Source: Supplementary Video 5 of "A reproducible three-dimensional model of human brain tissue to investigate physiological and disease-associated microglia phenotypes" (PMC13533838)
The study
The authors differentiate human induced pluripotent stem cells separately into cortical neurons, astrocytes and microglia, combine them into 3D tissue cultures, and compare these with flat (2D) co-cultures of the same cells.

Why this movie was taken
It is part of the 2D versus 3D comparison of neuronal network activity, done at about 3 months. It shows a 2D co-culture, grown on a surface coated with poly-L-ornithine and laminin. The single greyscale panel is calcium imaging. The methods, written for the 3D cultures, give the dye as Fluo-4 AM (brighter when calcium rises), confocal imaging and about 400 ms per frame; the same is presumably true here. The dye is not specific to one cell type. No stimulus or drug is described. The iPSC line is not stated for this movie. The printed clock, apparently min:s, runs from 00:00 to 03:05 over 465 frames. No scale bar is shown.

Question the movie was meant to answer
How does calcium signal behave over time in individual cells of the 2D co-culture, and how do different cells relate to one another in time?

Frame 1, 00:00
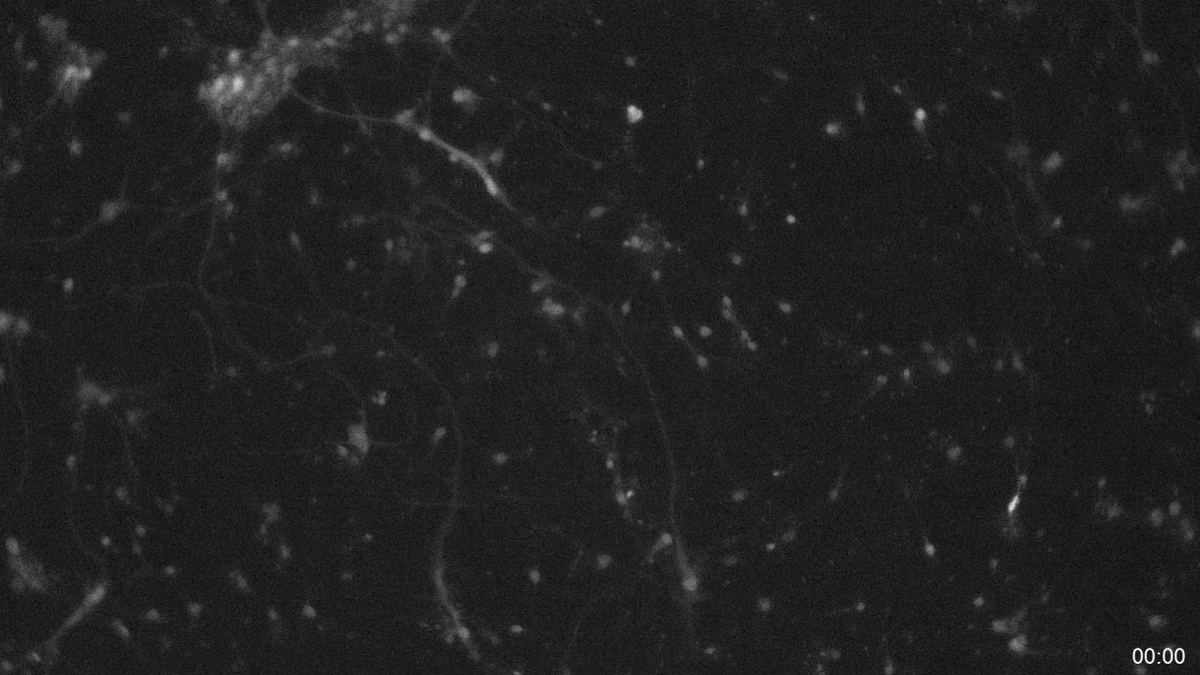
This flat co-culture combines human iPSC-derived cortical neurons, astrocytes and microglia on poly-L-ornithine/laminin, about three months on. In such networks, neuronal spikes open voltage-gated calcium channels, and synaptic input adds calcium through NMDA receptors; pumps and exchangers then clear it over about a second or more. Astrocytes and microglia usually produce slower transients, largely by releasing calcium from internal stores. Fluo-4, presumably the dye here, enters all three cell types, so identity must be inferred from shape and kinetics. With no stimulus described, the recording tests whether cells fire spontaneously, and whether synapses bring them into step or leave each on its own schedule. At roughly 400 ms per frame, single spikes blur together, but bursts should register.

At the start, the cells have sorted unevenly: many somata are packed into one large aggregate, from which long, probably neuronal processes run out, while many small, rounded cells lie scattered with few visible connections. A beaded row of bright spots could be a varicose or degenerating neurite, or simply aligned small cells. Most cells sit at a dim, modest signal. A few are brighter, including one elongated cell or process, but a single frame cannot separate active calcium entry from heavier dye loading, thickness or poor health.

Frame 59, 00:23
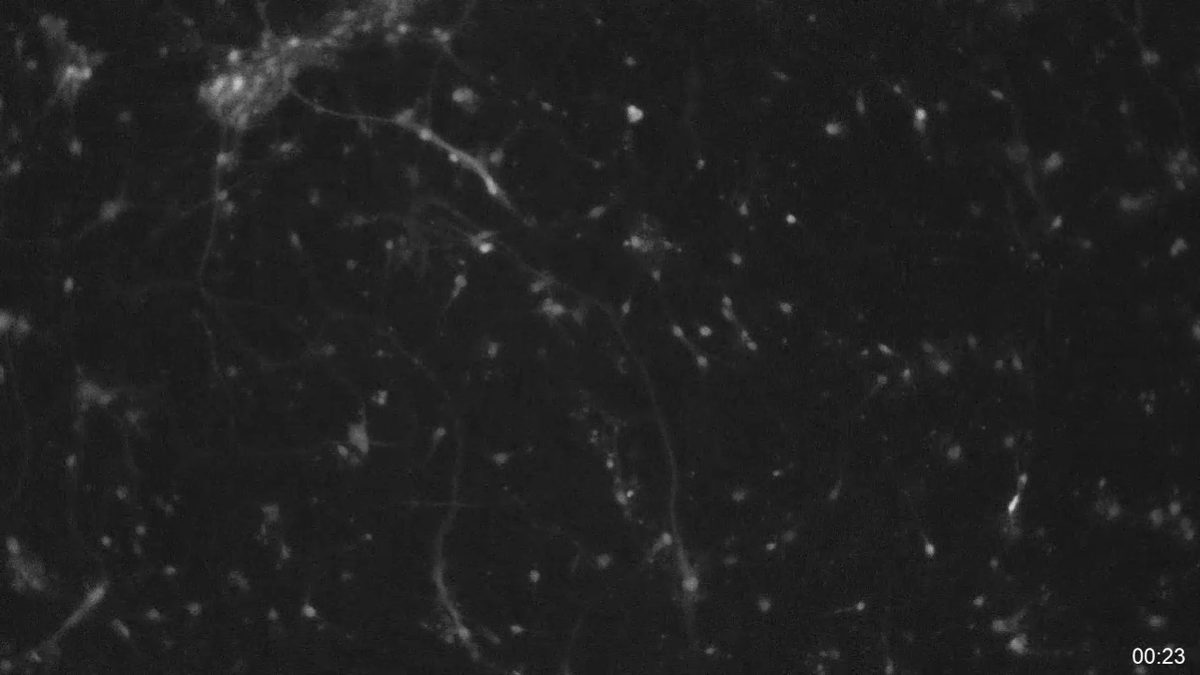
The culture is active from the first seconds, but slowly and cell by cell. About ten scattered somata gain calcium signal by 00:23. One among the round cells at the tail of the aggregate starts near 00:09 and keeps climbing, a small soma on the bright elongated process starts near 00:05, and a small soma in the loose row across the field roughly doubles from about 00:12. One soma on the aggregate's upper edge begins to rise near 00:17. These climbs take several seconds to tens of seconds, so they are not single spikes; slow store release in glia, or calcium accumulating during repeated firing in neurons, could each produce them. The start times are spread out and most other somata stay flat, so no network-wide burst is under way.

The brightest cells, including the elongated one beside the aggregate and the small intense one on the opposite side, hold the same signal within a few percent. That favours heavier dye loading, thickness or steadily raised calcium over being caught mid-burst. Some thin neurites look fainter, probably because the video smooths away image noise rather than because calcium falls.

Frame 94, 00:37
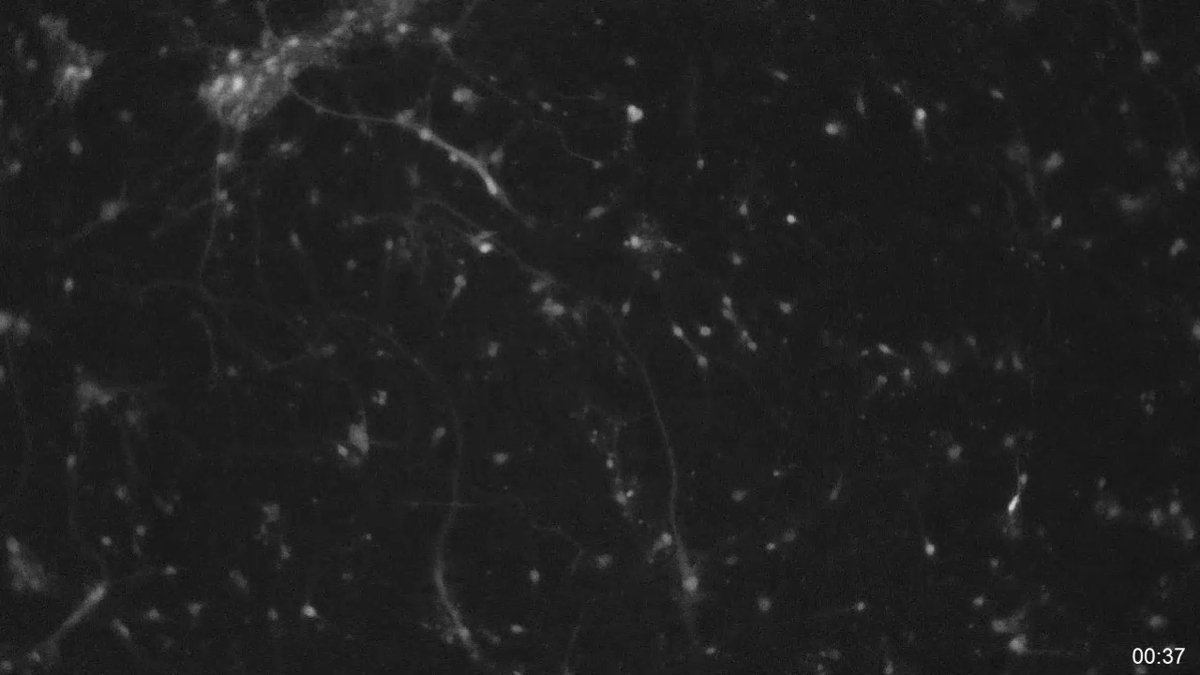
Single cells keep rising and falling on their own schedules through 00:37. The soma on the aggregate's upper edge peaks near 00:30, about half again above its resting signal, and is already declining by 00:37. A second soma inside the aggregate steps up by about a third near 00:34 within a few seconds, and a small soma below and to the far side of the elongated cell climbs steadily from about 00:20. An elongated cell farther from the aggregate makes a slow, shallow rise from about 00:27, while the soma on the bright elongated process falls back to its resting level. Both fast steps and slow climbs are therefore present, so more than one mechanism or cell type is probably involved.

The two aggregate somata rise about 17 seconds apart and their packed neighbours stay nearly level, so contact alone does not bring these cells into step. Several thin neurites look slightly clearer along their whole length with no travelling front, so video smoothing or a small focus change is likelier than calcium entry. The persistently bright cells hold their level, again favouring loading or steady calcium over repeated firing. There is still no network burst in view.

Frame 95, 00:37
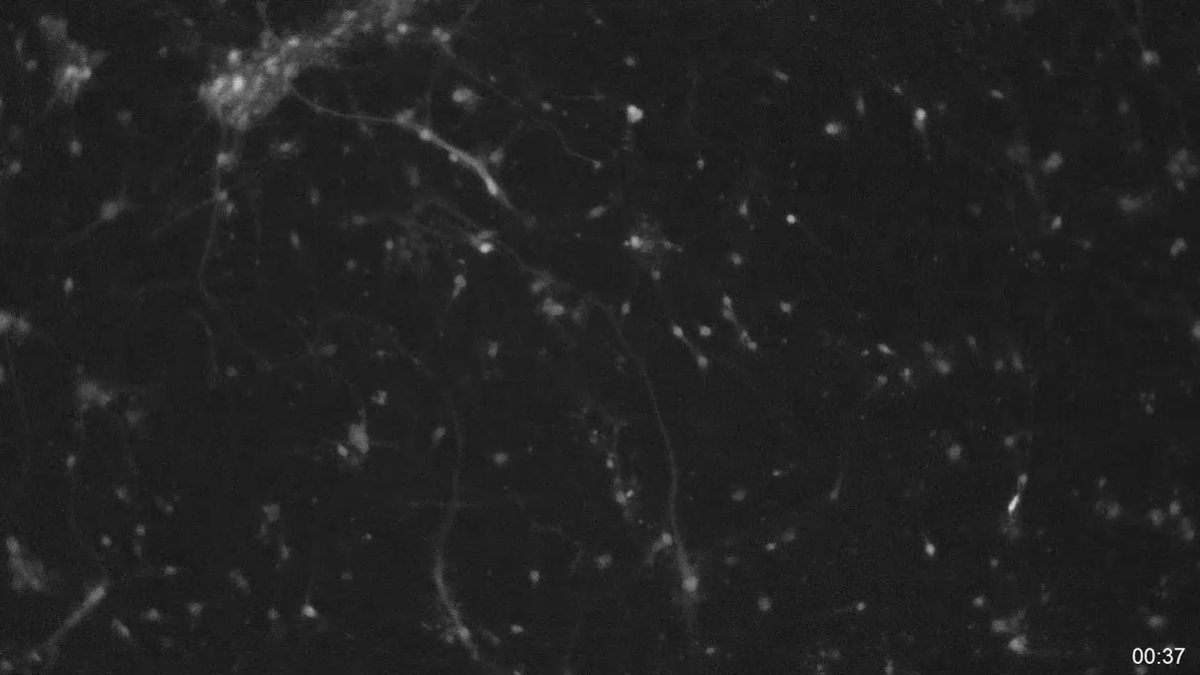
The culture does not visibly change here: both frames fall within the same clock second, and no soma, including those packed in the aggregate, gains or loses calcium signal beyond flicker. An interval this short could catch the sharp onset of a burst, but it says nothing new about slow astrocyte-type transients.

The thin neurites below the aggregate look fainter again, undoing the slight sharpening noted earlier. Several separate branches fade together, while the somata along them and the small cell clusters nearby hold their level. Calcium clearance after a spike would more likely show as a decline from a preceding rise in particular cells or branches, so video smoothing remains the better explanation. This reversal strengthens the earlier reading that the neurite sharpening was not calcium entry, and it shows that faint neurites are poor reporters of activity here. The brighter somata offer a more reliable test.

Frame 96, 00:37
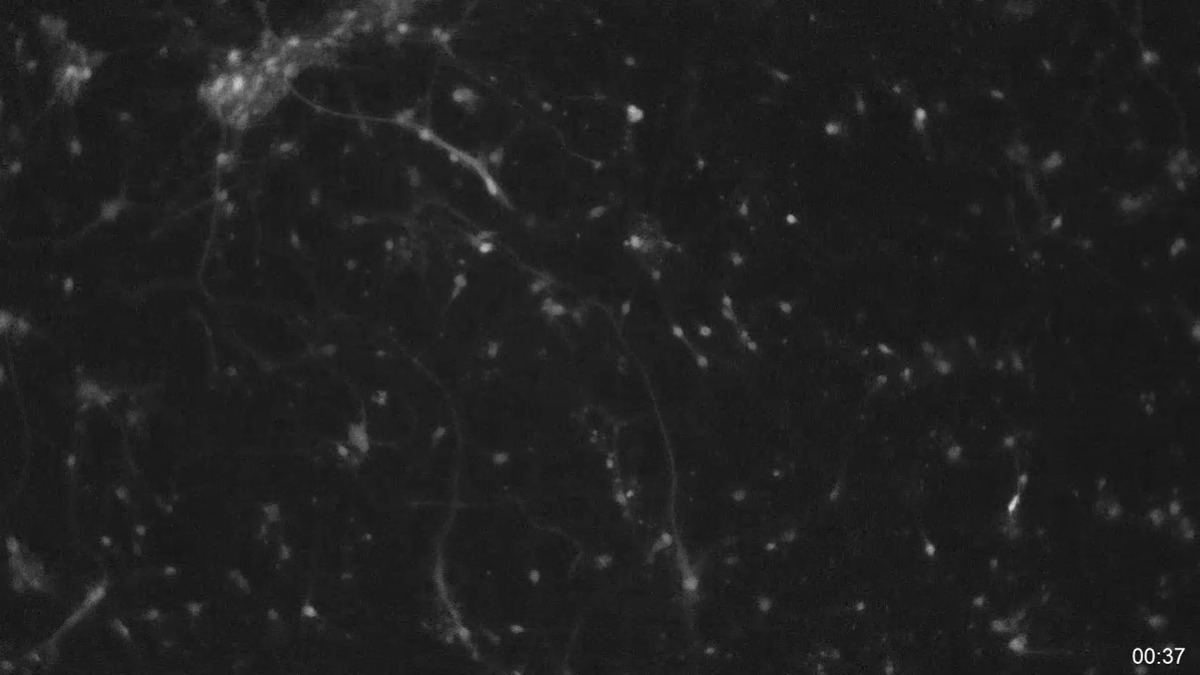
One small soma far from the aggregate, in the scattered cells on the opposite side of the field, is starting a calcium rise. It gains nearly a fifth of its signal in this single step of about 0.4 seconds, from a baseline that had been flat for many seconds. So abrupt an onset would fit the first spikes of a burst, or a sudden opening of internal stores; the interval is too brief to show how far it goes. The somata in the small clusters below the aggregate and the bright elongated cell keep nearly the same calcium signal, and no group of cells starts to rise together, so this is a single cell acting alone rather than the front of a population burst.

Thin neurites change in mixed directions: some branches below the aggregate blur while others elsewhere become slightly clearer, with no matching change in nearby somata. A local dendritic event could spare the soma, but would not readily explain such scattered, opposite changes across unrelated branches. Video compression therefore remains the likelier cause, and there is still no evidence of activity passing from cell to cell.

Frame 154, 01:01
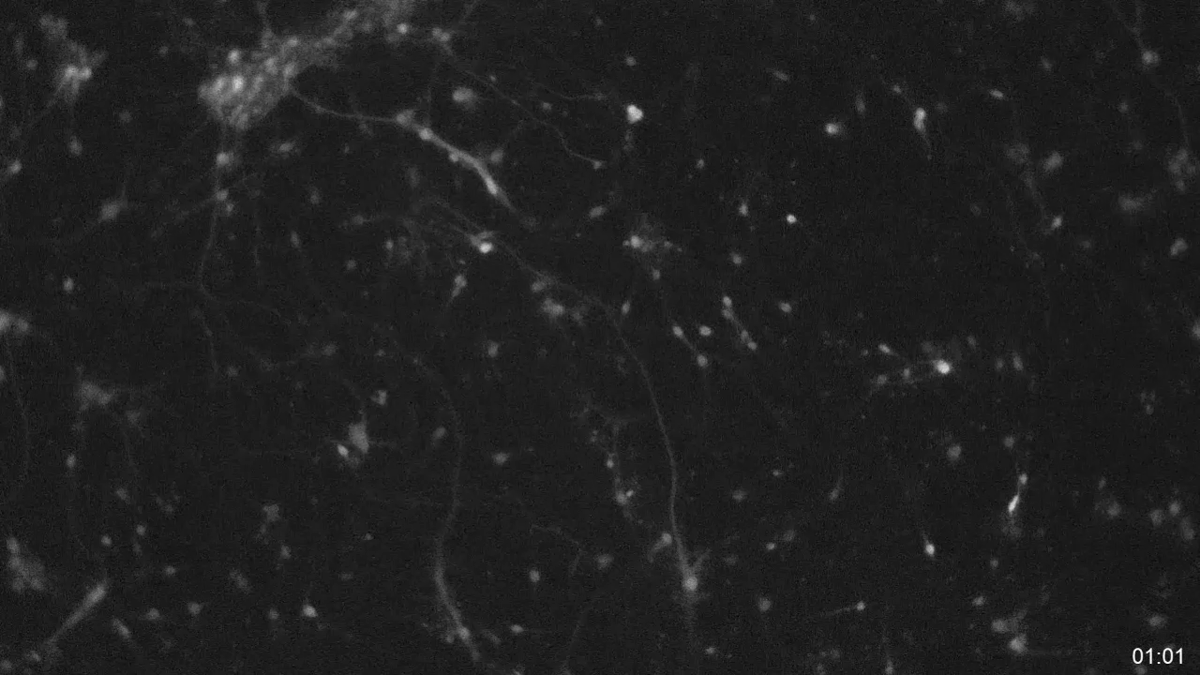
One cell in the loose row across the field from the aggregate makes the largest event so far. It is at baseline until about 00:52; near 00:53 its soma and all its branches, to their far ends past several small neighbours, start to rise within a single frame of about 0.4 seconds. The branches reach half their rise about a second before the soma, which climbs more than threefold in roughly three seconds and is still bright at 01:01 as the branches fade.

An onset shared by the whole arbor in under half a second fits electrical invasion, with calcium entering through voltage-gated channels; thin branches lead because they have more membrane for their volume. In mouse hippocampal astrocytes, process-to-soma spread takes several seconds (PMC11089000). A bursting neuron is therefore the better guess, although the signal lasts far longer than the roughly 0.4-second transients typical of cultured cortical neurons (PMC11452489), so prolonged firing, slow clearance or added store release is needed. An astrocyte is not excluded.

The small somata along the branches show no comparable rise, so it does not recruit its neighbours. Elsewhere smaller rises continue out of step, including in a soma on the elongated process and in the aggregate.

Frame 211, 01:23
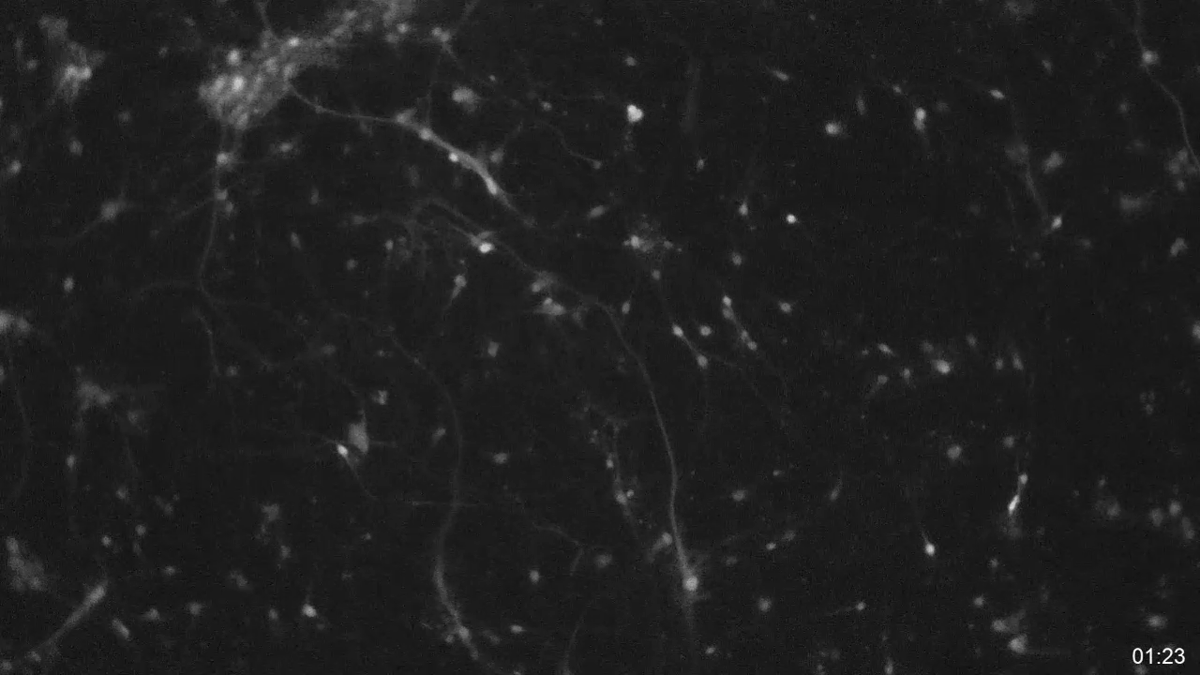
The active cell clears its calcium slowly. Its soma has fallen only a little past halfway by 01:23, still about 40% of the rise above its resting level, so half-clearance takes about 25 seconds and recovery is incomplete. The branches are back near baseline by about 01:08. Thin processes have a high surface-to-volume ratio, so pumps can empty them faster than a soma; SERCA and membrane pumps probably share the work.

The decline is smooth with no second peak, which suggests one trigger rather than continued firing. So slow a soma is unusual for a neuron and typical of astrocytes: Fluo-4 spikes in rat cortical astrocytes last about 25 seconds (PMC387267). But Fluo-4 itself buffers calcium, and in suprachiasmatic neurons it has been linked to spikes 5–60 seconds long (PMC2835761), so decay alone cannot identify the cell.

The small somata along its branches never rise in turn, so no wave leaves it. Other cells act independently: the soma on the aggregate's upper edge rises again from about 01:05 by about half, the soma on the elongated process climbs at about the same time, and a soma below the aggregate brightens in steps without falling back. Near 01:23 a large soma beside the aggregate starts a slow rise.

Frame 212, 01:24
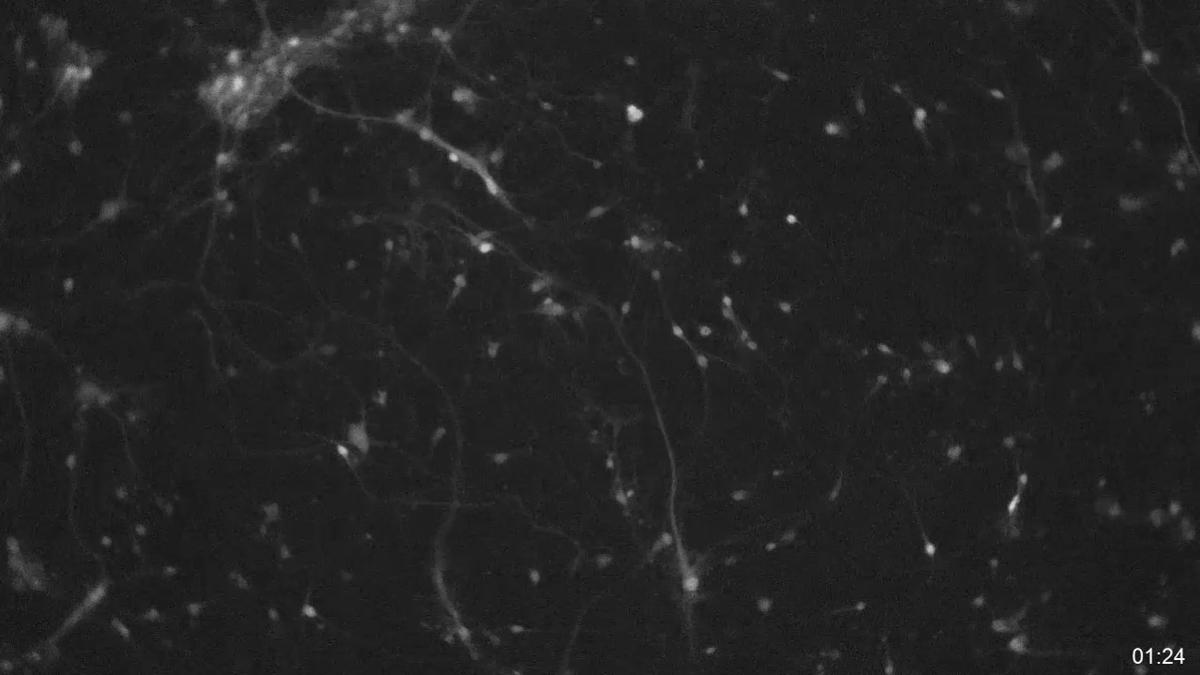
The culture does not visibly change over this second. The aggregate, the small somata strung along the process below it and the persistently bright cells all hold their calcium signal, and no group of cells starts to rise together. The cell that was active earlier shows no second rise, so nothing yet suggests that it oscillates or that its event triggered a delayed response in its neighbours.

Faint neurites across the field, including the branches below the aggregate, become clearer all at once while their somata stay level. A network burst reaching this many branches should also raise calcium in at least some of the cell bodies, so a refresh of the compressed video is the likelier cause. The clearer view does show that the aggregate's long processes branch among scattered cells. Physical reach is therefore present, but functional synapses cannot be inferred from it.

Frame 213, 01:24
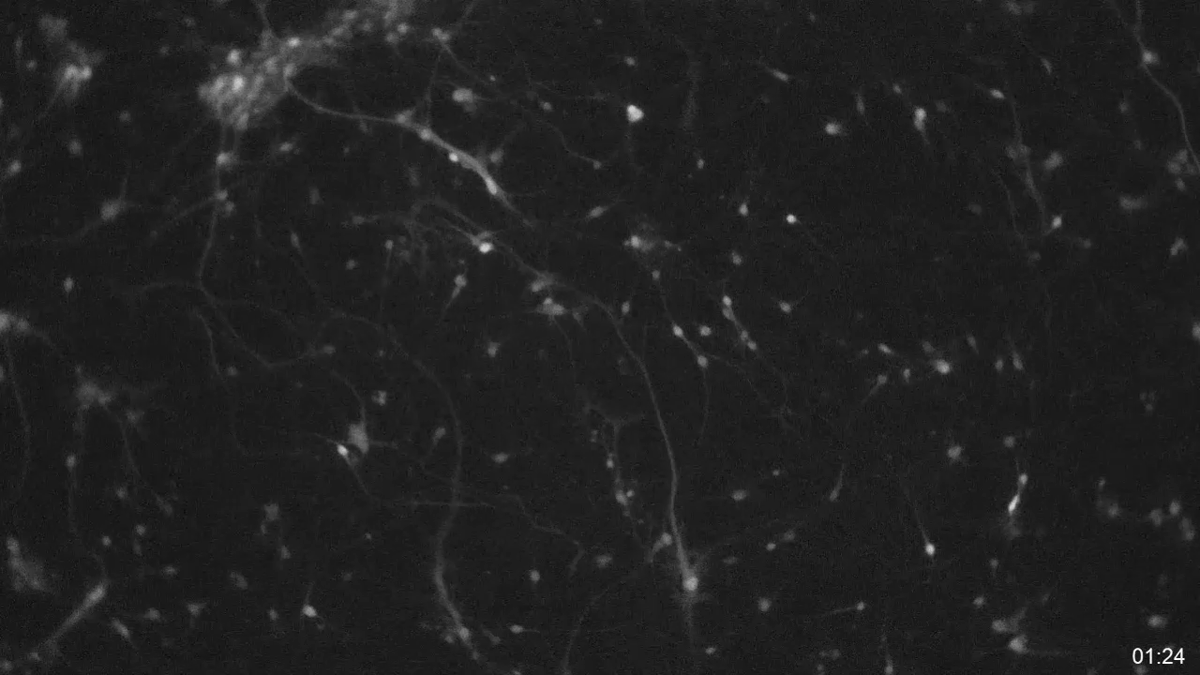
The culture shows no burst onset within this second. The aggregate, the somata strung along the process below it and the persistently bright cells hold their calcium level, and the cell that was active earlier shows no second rise. At least two other cells are part-way up slow climbs begun about a second or two earlier, a large soma beside the aggregate and one among the scattered cells beyond its long process, but each gains too little per frame to see here. Such gradual climbs fit slow release or accumulation better than a spike.

The branches below the aggregate again look crisper along their whole length, with no advancing front and no matching rise in the somata they pass. Subthreshold or local calcium entry could spare the somata, but would not readily sharpen several unrelated neurites together, so video compression remains the likelier cause. Their continuous, largely unbeaded outlines suggest that these processes are structurally intact, so the lack of network bursts probably does not reflect wholesale neurite degeneration, though the image cannot show whether they conduct spikes or release transmitter.

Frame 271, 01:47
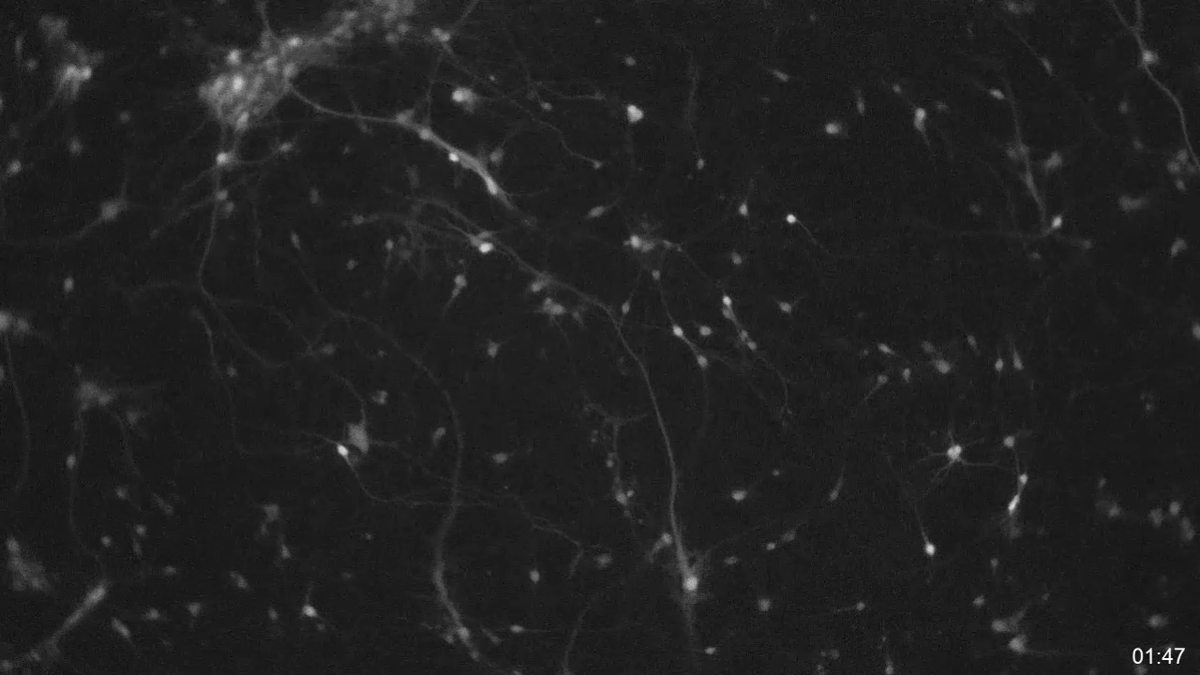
A second cell now produces a large, fast calcium rise, filling its soma and a crown of fine radial processes. It sits close to the loose row that holds the first responder. Near 01:45 the soma and the whole crown begin to brighten within one or two frames; the processes are near maximum in about a second, while the soma more than doubles by 01:47.

This repeats the first responder's pattern, and the shared onset again fits a neuron whose burst invades its dendrites better than a slow wave of store release. The stellate outline suits a multipolar neuron as well as an astrocyte or ramified microglial cell, so identity stays open.

The first responder keeps clearing and is still slightly above rest. The new rise starts about 52 seconds after that cell's onset, too late for direct relay. A small soma close to the stellate cell has already risen twice, near 01:26 and 01:39, without setting it off.

Elsewhere a large soma beside the aggregate and a cell among the scattered somata climb over about 15 seconds, a much slower and more glia-like rise. Small somata on the process below the aggregate make repeated small steps, and the soma on its upper edge starts another rise at 01:47. Events are more numerous but remain staggered.

